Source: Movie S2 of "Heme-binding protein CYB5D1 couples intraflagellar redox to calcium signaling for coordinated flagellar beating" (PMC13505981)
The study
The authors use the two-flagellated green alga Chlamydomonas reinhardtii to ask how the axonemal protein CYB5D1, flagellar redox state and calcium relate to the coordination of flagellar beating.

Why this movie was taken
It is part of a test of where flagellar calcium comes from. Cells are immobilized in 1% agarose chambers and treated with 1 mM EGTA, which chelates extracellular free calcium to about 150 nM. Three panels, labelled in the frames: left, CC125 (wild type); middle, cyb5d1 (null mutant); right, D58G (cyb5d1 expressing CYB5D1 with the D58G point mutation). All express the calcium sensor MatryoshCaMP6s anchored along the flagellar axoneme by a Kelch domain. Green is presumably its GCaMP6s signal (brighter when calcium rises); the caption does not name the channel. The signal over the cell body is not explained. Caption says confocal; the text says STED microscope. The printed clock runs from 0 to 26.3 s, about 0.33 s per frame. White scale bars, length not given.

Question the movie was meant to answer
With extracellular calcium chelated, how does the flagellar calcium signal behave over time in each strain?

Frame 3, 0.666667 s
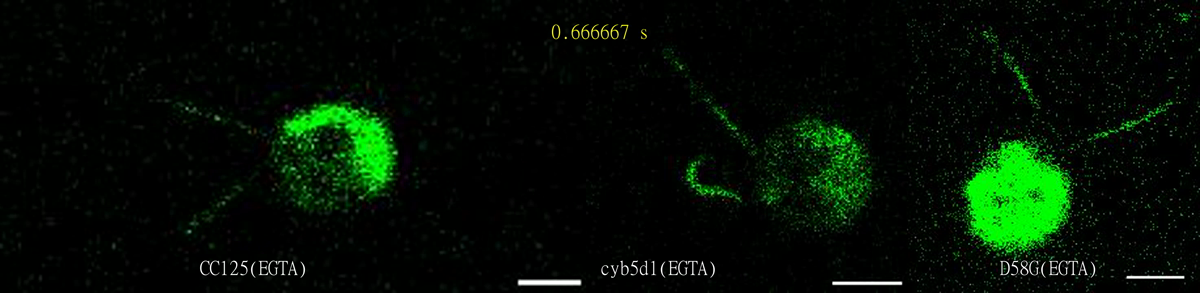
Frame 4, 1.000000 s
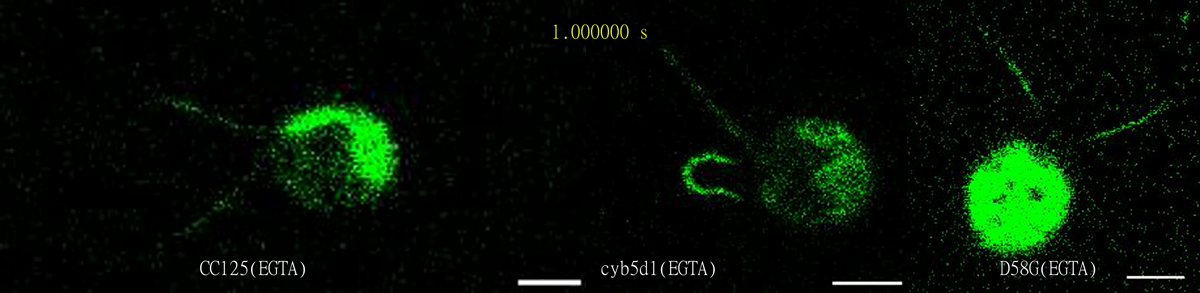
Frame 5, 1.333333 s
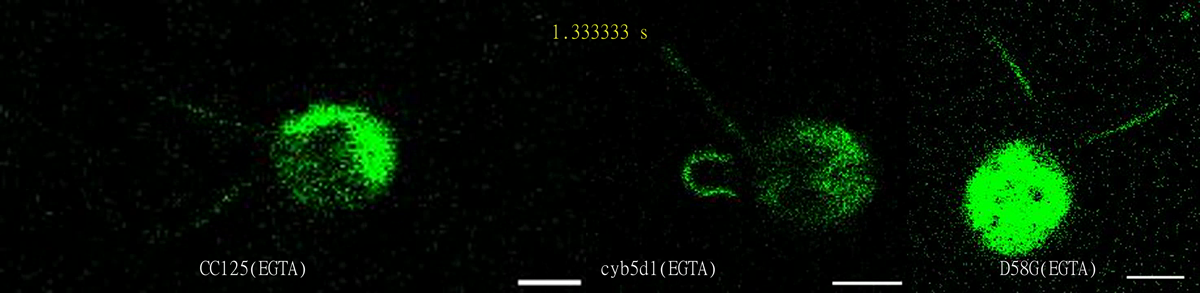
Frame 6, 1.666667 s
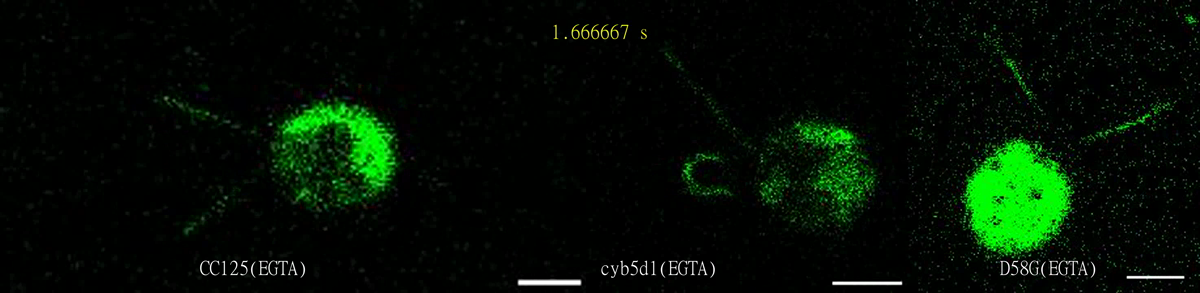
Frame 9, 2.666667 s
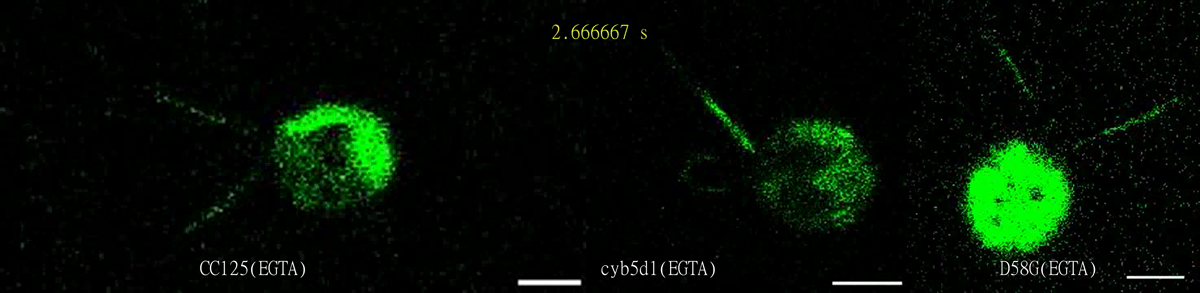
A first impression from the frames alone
Rises fill the whole axoneme almost at once, which fits poorly with simple diffusion from the cell body. Seen: full-length filling within one or two frames. Partial onsets have a fairly abrupt edge, no lasting base-to-tip gradient follows, and there is no matching surge in the body. Partial onsets light the part nearer the bottom of the image first in both flagella, as a line scan interrupted by a sudden rise would. Known: cilia have no recognised internal calcium store, and buffered calcium spreads slowly over a flagellum's length. Inference: uniform onset suggests entry distributed along the flagellar membrane, or release from buffering sites on the axoneme, more than supply through the base. That conflicts with the simple reading that EGTA resistance means a cell-body source. With about 150 nM outside, entry driven by membrane potential remains possible.

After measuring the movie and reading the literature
Mutant flagella light up nearly all at once
In one alga lacking CYB5D1, with outside calcium chelated, all nine measured calcium flashes filled the flagellum within one or two image frames and the half-lit frames mostly reflect the microscope's scan, but where the calcium comes from was not tested and flashes in other cells sometimes began in, or stayed within, one stretch.

The source of this calcium was not tested: no channel mutant, BAPTA or fast line scan exists here. What can be judged is the shape of the rises.

In the S2 cyb5d1 cell in EGTA, 9 of 9 measured rises fill the flagellum within one or two frames. The straight flagellum shows no base precursor in 3 of 3 events and stays tip-weighted as it fades.

The half-lit frames are mainly a scan effect. The S2 straight flagellum points up and its base lights first. In S5 and S6 three flagella point down, and 7 of 7 detected partial onsets light the tip first. Over 14 partial onsets in four cells, 12 light the lower image first; events are not independent, and two of the seven are weakened by movement. The exceptions are S1 frame 7, base first, and hook frame 36.

The same reversal bounds speed. The scan passes an unlit base and meets a lit tip within about 0.06-0.13 s. Base-fed diffusion at 50 um2/s or less fails in a simple model; nearly free calcium with a saturating source does not. Supply from the base is therefore less likely, not excluded. Rapid equilibration from cytoplasm into mammalian motile cilia is reported (PMC4714969, abstract).

Several measurements go against uniform filling. S5 left has a base-only signal one to two frames before one of six rises, and a tip-weighted one before another. Decay is usually base-weighted in S5 left and S1, and one hook event drifts from 0.89 to 2.67 upper to lower. S6 has base-only and mid-shaft signals. The D58G cell in S4 holds signals in one region. The S5 anterior region rises slightly at onset, and the S2 body is about 1 sd high before three onsets; body light may not report calcium.

The paper plots mostly full-length stripes in SI Fig S10 and reports persistence in EGTA, without discussing onset shape in the passages read. Fig 5E, this exact condition, was not available. The paper speaks of intraflagellar stores and membrane channels, and I found no cell-body claim. Methods give 5.22 frames/s, so the clock is probably stretched.

The nearest opened work, PMC9891718, has flagellar influx events abolished by EGTA and distally reduced without CAV2. What remains new is the onset shape of the EGTA-resistant mutant events. I put entry or release along the flagellum at about 75% together, with channels the simplest form at about 60%; the two are not separated here.

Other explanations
1. Rapid supply through the base, nearly unbuffered, saturating the sensor (about 20%). For: D=220 um2/s with base 30x Kd gives tip:base 0.99 at 0.1 s, so the model does not exclude it; base precursors, base-weighted decay in S5 left and S1, and the S5 anterior rise. Against: 0 of 3 S2 straight and 5 of 6 S5 left events lack a base-only precursor; the straight flagellum is tip-weighted; the mid-shaft signal in S6. 
2. Basal trigger followed by regenerative entry along the membrane (a sub-case of distributed entry). For: S5 12-14. Against: most events show no precursor at this frame rate. 
3. Release from sites on or in the axoneme (about 15%). For: persists in EGTA; the authors mention intraflagellar stores. Against: no recognised ciliary store (established knowledge). Not separable from entry here. 
4. Movement or focus (under 5%). Against: a still flagellum lights and fades over several frames while its neighbour stays dark. 
5. Incomplete chelation near the cell, hence ordinary influx: untested; the paper's silent wild type is a different cell. It is compatible with the best explanation.

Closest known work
Nearest opened: PMC9891718 (keyword passages): axonemal DRC4-GCaMP kymographs at 20 frames/s; flagellar influx events not correlated between the two flagella, absent in 1 mM EGTA, reduced mainly distally in the cav2 mutant ppr2. Same: anchored sensor, independent flagellar events, evidence that channels along the length contribute. Differs: no cyb5d1, no EGTA-resistant events, no onset-speed analysis in the passages read. What is left as new: the full-length onset of EGTA-resistant cyb5d1 events, the raster explanation shown by orientation reversal, and the occasional local starts. 
Not opened, abstracts only: PMC4714969 (cytoplasmic calcium rapidly equilibrates into mammalian motile cilia, against 'body supply must be slow'); PMC9813980; PMC3555763 and PMC5111745 (onset pattern not checked).

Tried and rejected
Base-to-tip wave as cause of S2 partial frames: rejected, as tip-down flagella are tip first in 7 of 7. Universal lack of base precursor: rejected (S5 12-13, S6 77-78). Universal lack of gradient: rejected (S5 left and S1 decay). Body surge: not resolved, low power. Diffusion with D of 50 um2/s or less: rejected for fast events within the model; 220 um2/s with saturating base not rejected. First run of the model failed on an array error and was rerun. D58G as an equal control: not usable, signals weaker and regional. Hook arc order not used, base end uncertain.

